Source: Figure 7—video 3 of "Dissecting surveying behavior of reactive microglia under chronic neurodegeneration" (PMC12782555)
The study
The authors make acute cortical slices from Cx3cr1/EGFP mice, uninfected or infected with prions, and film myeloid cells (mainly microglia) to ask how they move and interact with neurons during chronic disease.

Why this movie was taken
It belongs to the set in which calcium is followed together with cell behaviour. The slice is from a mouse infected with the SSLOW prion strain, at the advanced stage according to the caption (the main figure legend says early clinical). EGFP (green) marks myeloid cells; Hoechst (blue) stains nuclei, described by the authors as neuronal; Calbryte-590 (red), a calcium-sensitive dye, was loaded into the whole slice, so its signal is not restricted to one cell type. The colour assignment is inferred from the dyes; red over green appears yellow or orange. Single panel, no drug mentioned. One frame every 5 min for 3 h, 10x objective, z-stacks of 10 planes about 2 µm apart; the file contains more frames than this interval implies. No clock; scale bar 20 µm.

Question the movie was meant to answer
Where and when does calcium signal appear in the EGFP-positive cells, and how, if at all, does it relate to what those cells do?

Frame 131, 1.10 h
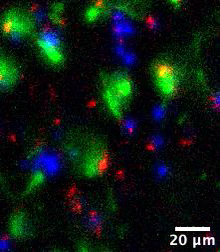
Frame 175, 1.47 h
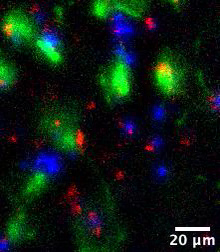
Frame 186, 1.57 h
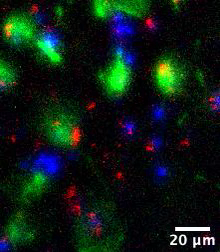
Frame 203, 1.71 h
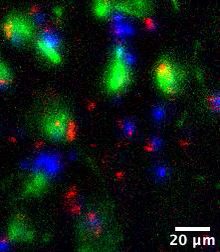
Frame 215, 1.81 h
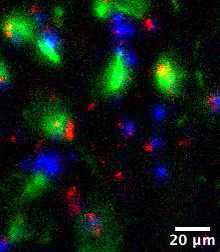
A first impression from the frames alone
The migrating microglia may collect Calbryte spots one after another and stop at the last one. Frames: two small, nearly stationary Calbryte spots lie on its route. The first abuts the large focus at about 1.03 h and is no longer separate afterwards. The second lies under the veil from about 1.3 h, is covered by the dense body by about 1.7 h, and is not resolved from the large focus by 2.20 h. The run ends around this second spot, while a spot just off the route remains. Inference: foraging for dye-rich debris, bodies of damaged cells or synaptic material could set both route and stopping place. Chance overlap in a field full of spots is a serious alternative.

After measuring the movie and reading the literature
One of two dye spots vanishes beneath microglia
A migrating immune cell in a prion-infected mouse brain slice swept over two stationary red dye spots: one vanished as the cell passed, the other was still in its original place after the cell body had moved off it, so one spot may have been taken up but a collecting trip that ends at the last spot is not supported.

The tests this claim needs most, depth tracking and a cargo label, cannot be run on a projected movie, and one test that could be run came out against it: the second spot did not move with the cell.

A microglial cell in a prion-infected slice crosses about 57 um of tissue in 85 min with a bright red compartment at its edge. Did it gather the small stationary red spots on its way and stop at the last? This is one cell and two spots. After removing repeated frames and early drift, the two spots behave differently.

The first spot already lies under thin green when the red compartment arrives at about 1.1 h. Its signal falls from 106-136 to 28 within about 15 min of the passage, and nothing comparable reappears nearby. Most other stationary spots keep their signal. I first thought the compartment failed to brighten, which would argue against uptake. A recovery test showed that saturation hides over half of an added spot, and later sums lean upward without being significant. Uptake, displacement and a change of depth therefore all remain open.

The second spot is overlapped. At 2.3 h, with the green body 7-8 um away, a separate red peak is still at the original place. That meets the first reader's own condition for refutation up to that time; afterwards the compartment covers the site and the spot's fate is unknown. The cell slows and shuttles there without a clean stop.

A third spot within about 8 um was left. Randomly placed routes meet two or more spots in 7-19% of trials, though only 4-6% end at a spot. Over four calcium movies, 2 of 7 contacted and 5 of 97 uncontacted spots were lost (p = 0.07), but one of the two had faded before contact; without it, 1 of 6 (p = 0.31). In fig7-video4 red material stays behind as a cell leaves.

The paper reads red in these cells as sustained calcium; the fate of stationary spots was not found in the text read or in Figure 7. Microglia removing red-labelled injured neurons in slices is known (PMC3398896), and autofluorescent lysosomal material is a known confound (PMC10624656).

Verdict: the overlaps are real; 1 of 2 spots was lost at contact, cause untested. Sequential collection ending at the last spot is not supported. What is left is one possible uptake event of a known kind.

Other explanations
1. Uptake or dragging of spot 1 alone (about 35%). For: loss within about 15 min of contact, no return, brief trailing cloud, light balance compatible. Against: one event; gain not significant; cloud gone within two time points.
2. Sequential collection that sets route and stopping place, the reader's proposal (about 5%). For: two contacts in a row and slowing near spot 2. Against: spot 2 did not co-move to tp28-30, a near-route spot was left, encounters are within chance range.
3. Spot 1 faded or left focus independently of the cell (about 10%). For: 5 of 97 uncontacted spots were lost and focus was held on EGFP. Against: coincidence with contact.
4. What the spots are is a separate matter: autofluorescent lysosomal material or trapped dye instead of Ca2+ is not excluded. Lipofuscin-like signal is documented inside and outside microglia with several laser lines, including 561 nm; I saw no dye-free control.

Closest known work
Nearest: PMC3398896 (opened in passages). EGFP microglia in slice culture migrate to propidium-iodide-labelled injured neurons, surround them, and the red signal disappears between 20-min frames; it cites Petersen and Dailey 2004 (not opened) for migrating microglia engulfing red-labelled damaged cells. Same: a red target vanishes as a migrating microglia covers it. Differs: known dead-cell label, NMDA injury, whole neurons. Left as new: at most one small Calbryte spot lost under one cell in a prion-infected slice, with uptake unproven.
PMC13365027 (opened in passages): same group, Calbryte bursts in aged and prion microglia; collection of spots not found in the passages returned.
PMC10624656 (opened in passages): autofluorescent lysosomal material can be mistaken for engulfed cargo.
PMC9674339 (abstract only): zebrafish microglia engulf one apoptotic neuron at a time.

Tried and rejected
1. 'The focus did not gain light' was my first argument against uptake; withdrawn after the recovery test, because saturation hides more than half of a fully overlapping spot. 2. The light rise at spot 2 (29k at tp21 to 38-41k at tp24-26) exceeds spot 2's own ~4.3k, so it is not evidence of merging. 3. Automatic focus tracking failed at tp27-28 (jumped to spot 2) and the moving tracker for spot 1 latched onto the focus, so fixed-site values were used. 4. Random routes: two encounters within chance. 5. Survival by contact: too few contacts (7). 6. Video 1 candidate: faded before contact. 7. Green bleed-through: half of bright-green pixels have red below about 26 of 255. Not possible here: 3D tracking, a lysosomal or pH-sensitive label, a dye-free control.

